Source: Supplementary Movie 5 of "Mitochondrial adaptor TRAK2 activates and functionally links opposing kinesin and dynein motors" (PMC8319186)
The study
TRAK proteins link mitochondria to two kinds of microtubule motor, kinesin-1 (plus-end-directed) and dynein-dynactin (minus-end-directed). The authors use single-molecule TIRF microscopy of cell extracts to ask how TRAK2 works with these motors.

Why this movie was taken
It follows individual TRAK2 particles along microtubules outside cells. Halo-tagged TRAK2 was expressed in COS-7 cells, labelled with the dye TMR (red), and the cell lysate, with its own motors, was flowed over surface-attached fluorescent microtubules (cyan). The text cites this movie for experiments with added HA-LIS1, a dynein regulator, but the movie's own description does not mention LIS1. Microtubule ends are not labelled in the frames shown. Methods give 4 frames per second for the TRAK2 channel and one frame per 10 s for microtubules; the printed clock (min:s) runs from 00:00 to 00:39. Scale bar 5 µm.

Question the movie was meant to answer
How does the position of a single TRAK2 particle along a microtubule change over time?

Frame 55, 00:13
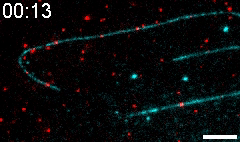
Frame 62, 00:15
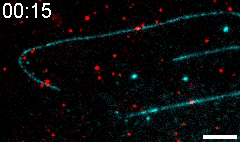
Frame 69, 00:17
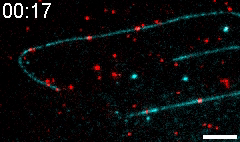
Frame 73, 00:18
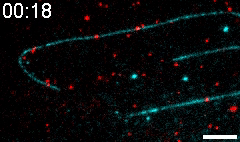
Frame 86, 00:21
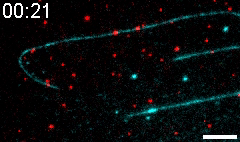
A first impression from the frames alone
A bright tubulin patch appears on the lattice, a TRAK2 run starts on it, and the patch is gone in the next microtubule image. Seen: the microtubule signal gains a compact, slightly elongated bright patch around frame 55. It is brighter at frames 86-115 and absent by frame 118. At frame 110 TRAK2 overlaps it, and by frames 114-115 that TRAK2 has moved inward and begun its roughly 7 µm run. My notes gave the start as about 3.7 µm inside the end but missed the patch. The earlier cluster also nearly paused around this position, near frames 32-33, before the patch was visible. Inference: a tubulin fragment or short microtubule may have docked on the lattice, perhaps bridged by TRAK2-motor complexes, making a local landing or start site and possibly leaving when the motor engaged. Alternatives are chance overlap, a fragment floating in and out, or lattice repair from free labelled tubulin. The microtubule images are refreshed only every several seconds, so the order of patch loss and run start is unresolved.

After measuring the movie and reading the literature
Tubulin blob beneath one transport start, probably chance
In two consecutive images a blob of extra fluorescent tubulin lay on one microtubule, and one TRAK2 particle landed there and ran off, but with a single event nothing shows that the blob and the particle affected each other.

The tests that would link this patch to transport cannot be run here: tubulin was sampled every 32 frames, there is one patch, and one long run began on it. The observation stands; the mechanism is untested.

On the long straight microtubule, about 3.5 µm inside its left end, 2 of 6 microtubule images carry a compact extra tubulin signal of 37 and 86 grey levels, against a spread of 5.5 elsewhere on the same lattice. It is unsaturated, its flanks are unchanged, and it is the strongest transient feature in that channel. It is real. Its life is only bounded, at about 8 to 24 s by the clock.

The patch shifts about 0.7 µm between the two images, with haze on one side. That suits loosely held polymer or aggregate from the partly labelled tubulin in a methylcellulose buffer, though a loose microtubule segment moving toward the glass is not excluded. Repair fits poorly: seeds and free tubulin carry the same label, and published repair stretches were stable and scored after 30 minutes. The material's identity is inference.

A TRAK2 spot appears on the patch in frame 107, creeps at about 0.4 µm/s for a second, and runs 7 µm, at about 1.1 µm/s once clear. Two measurements lean toward interaction: the slow start ends at the patch edge, and TRAK2 appearances at this site number 2 of 14 while the patch was displayed against 0 of 14 otherwise. Neither is decisive. The first run has 8 of 60 overlapping windows as slow with no patch, half of them at its own start. Over the whole movie the site takes 2 of 28 appearances, about 3 being expected, and these include repeat flickers. One of two long runs starting there by chance has probability about 0.2. The first cluster did not specially pause there, contrary to the note.

No TRAK2 spot sat on the patch just before landing, and no patch-sized tubulin signal travels with the runner afterwards, only a small rise. The patch was last recorded about 5 s before landing and is missing about 2.7 s after, if images appear when taken, so order is open.

Movie 2, the one testable comparison, shows no such patch, although it follows KIF5C rather than labelled TRAK2. Supplementary Fig. 2b prints two brief lattice brightenings in 1 of 3 microtubule kymographs, with no run starting on them at the time. Figs 3, 4 and 6 and later supplementary pages were not opened. The economical reading is an ordinary feature of this assay coinciding with a landing.

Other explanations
1. Loose segment of the microtubule, or a tethered neighbour, moving into the TIRF field: about 20%. For: haze on one side, site mildly bright in all 6 images, unchanged flanks. Against: the peak stays within 0.5 px of the lattice axis, and doubling so short a stretch of a still filament by height alone seems unlikely (inference).
2. Patch captures or slows TRAK2-motor complexes: about 8%. For: 1 of 1 long run beginning while the patch was displayed starts on it, slow until the edge; 2 of 14 against 0 of 14 appearances. Against: no overall landing excess (2 of 28); 8 of 60 overlapping windows of the first run are as slow with no patch displayed, 4 of them at its own start.
3. TRAK2-motor complex held or carried off the material: about 3%. Against: no TRAK2 spot on it in frames 100-106; no patch-sized tubulin excess under the runner in the next image. A small rise is present there (90 at x 168, against 66-84 in the other five images), far below the patch core of about 210-220.
4. Lattice repair: about 2%. Against: same labelling of seeds and free tubulin, reversal by the next image, movement.
5. Merge, compression or saturation artefact: about 2%. Against: unsaturated, neighbours unchanged; red under the patch is 15-16 in frames 100-106 (not compared with pre-patch frames).

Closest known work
PMC8319186 (source, opened): nearest. Same assay; Supp. Fig. 2b prints two unremarked brief lattice brightenings. Left as new: only a single coincidence of such a patch with a run start.
PMC7305210 (opened in passages): TRAK1 anchors and keeps kinesin-1 moving on crowded or obstacle-laden microtubules. Differs: tau islands and rigor kinesin, not tubulin; TRAK1, not TRAK2.
PMC7611741 (opened in passages): motor damage and tubulin insertion, micrometre stretches seen after 30 min by two-colour labelling. Differs: stable, slow, does not fit a reversible patch.
PMC10011603 (opened in passages): purified TRAK1/2 with dynein and kinesin, landing raised by MAP7; no tubulin patches in the passages returned.
PMC10022682 and PMC7280784: search abstracts only, not opened.
Searches for tubulin fragments docking on or carried along a lattice gave no direct match among the titles and openings returned.

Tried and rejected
Saturation. Hidden time gap at the refresh (tracks continuous). First cluster pausing at the site (not found). Runner carrying patch-sized tubulin (not found; only a small rise at x 168). Overall landing enrichment (2 of 28, not above chance; by epoch 2 of 14 against 0 of 14, not decisive). Bleed-through: red under the patch low in frames 100-106, no pre-patch comparison made. Blob search in Movies 1, 3 and 4 failed on false hits, so no absence is drawn from it.

